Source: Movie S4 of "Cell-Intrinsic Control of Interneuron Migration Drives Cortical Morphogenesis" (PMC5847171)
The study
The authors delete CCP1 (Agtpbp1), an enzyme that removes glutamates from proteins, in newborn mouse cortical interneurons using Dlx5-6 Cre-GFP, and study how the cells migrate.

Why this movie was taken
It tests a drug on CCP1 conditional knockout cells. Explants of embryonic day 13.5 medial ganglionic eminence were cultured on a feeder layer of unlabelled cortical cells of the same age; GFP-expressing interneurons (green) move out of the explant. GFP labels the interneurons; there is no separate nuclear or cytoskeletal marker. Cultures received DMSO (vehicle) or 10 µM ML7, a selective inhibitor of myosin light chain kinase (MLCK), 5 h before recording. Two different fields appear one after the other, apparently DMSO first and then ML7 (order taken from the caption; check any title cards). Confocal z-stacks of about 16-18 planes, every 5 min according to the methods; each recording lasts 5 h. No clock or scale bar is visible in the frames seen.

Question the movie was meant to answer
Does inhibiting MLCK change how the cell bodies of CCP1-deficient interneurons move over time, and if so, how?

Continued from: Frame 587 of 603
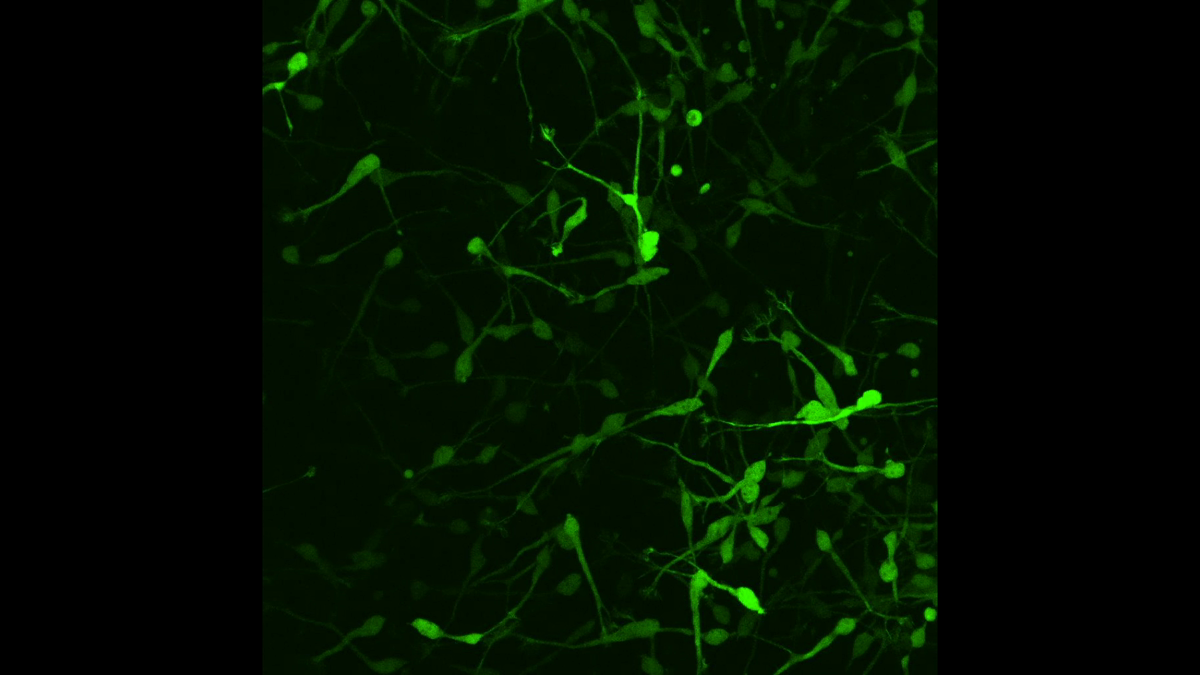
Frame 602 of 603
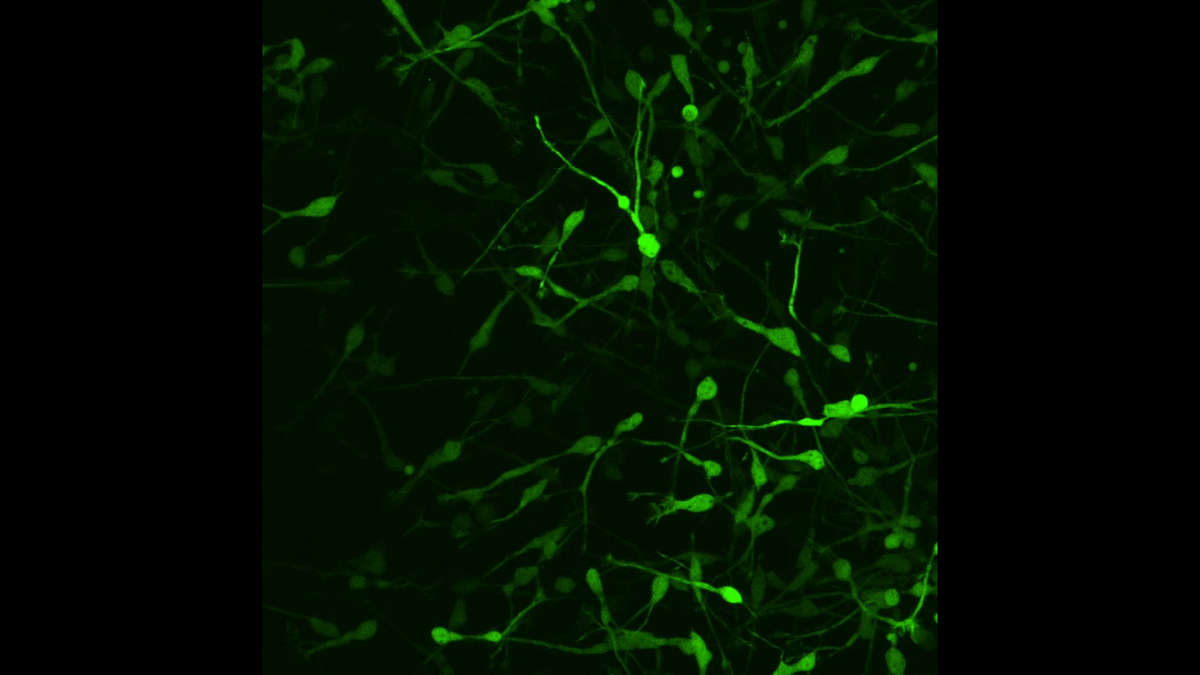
The ML7-treated interneurons end the recording still stepping and gliding side by side. Below the bright pair, one soma first separates from its partner and waits, then jumps into its splayed process, trailing a thin tail. Another soma nearby slides steadily down its leading process, while one beside the pair runs up and away with a tapered rear. With MLCK inhibited, residual myosin or microtubule pulling probably still powers these advances.

The newcomer's soma creeps while a swelling appears in its process ahead, and the lower-left cell creeps behind its neck and swelling, so swelling and soma remain separable. The stalled soma stays fixed while the left branch beside it lengthens again and loses its side forks. The upward branch persists too, so neither has won.

ML7 clearly does not abolish translocation; whether it changes pause length or speed requires tracking many cells.

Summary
Interneurons from the medial ganglionic eminence migrate in two linked cycles. A branched leading process explores and selects a path, while the soma waits, rounds and then advances, often into a swelling that formed ahead of it. That swelling probably carries the centrosome and Golgi. Microtubule pulling and rear actomyosin contraction probably move the nucleus, but GFP shows neither.

In the DMSO control named on the first card (frames 121–301), CCP1-deficient somata stepped, glided and paused on individual schedules. One reversed its polarity (202–253), the brightest merged with its swelling by 301, and one soma with two long processes held its place for about 4 h (121–265). After the ML7 card, treated cells (423–603) were already stepping by 446 and continued to 602. Long waits ended in abrupt jumps (524–560). One bright soma never jumped: it crept only about one to two soma widths in 5 h while its processes remodelled. Each field is 61 images, 5 min apart; treated cells had met the drug 5 h before recording, so its onset was not seen.

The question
Partly answered. MLCK inhibition did not abolish soma movement: treated cells jumped into swellings (446–464, 524, 560), made long runs (482) and repeated steps with short waits (587). The recordings give no sign that ML7 lengthened pauses. Across all detected somata, movement stayed below about a third of a soma width in 48% of 5 min intervals in ML7 and 62% in DMSO. Bright cells followed individually leaned the same way, with more large displacements in ML7, but varied widely and overlapped between fields. A review reports that losing CCP1 in these cells makes nuclear steps smaller and pauses shorter through altered MLCK regulation [PMC10538647]. Larger steps under ML7 would fit a correction of that defect; fewer still intervals would not fit longer pauses. With one field per condition, a denser ML7 field, imperfect automatic detection and no wild-type field here, neither a drug effect nor a rescue is shown. Tracking many somata across replicate cultures, including wild type with and without ML7, would be needed.

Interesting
1. Swelling and tip movement can separate from soma advance (control, 289–301; ML7, 464–602). Because both fields show it, the separation is not evidence that protrusion needs less MLCK. I am sure of the separation, unsure of the cause. Centrosome, nucleus and myosin reporters, with MLCK inhibition or depletion in interneurons alone, would test this.

2. Branch choice has no fixed order: rivals retract before the soma advances (271, 482) or after it arrives (301, 560). Losing a rival also failed to release the stalled soma (560). Branch selection and translocation may be separately controlled. I am fairly sure, despite overlaps. Sparse labelling and local photoactivation of Rac or RhoA could test it.

3. Abrupt steps and smoother glides coexist in both fields (271, 545–602). These may be two force modes, or one mode under different traction. I am moderately sure of the difference, though 5 min sampling could hide brief steps. Faster imaging with myosin and traction-force reporters, on defined substrates, would separate these explanations.

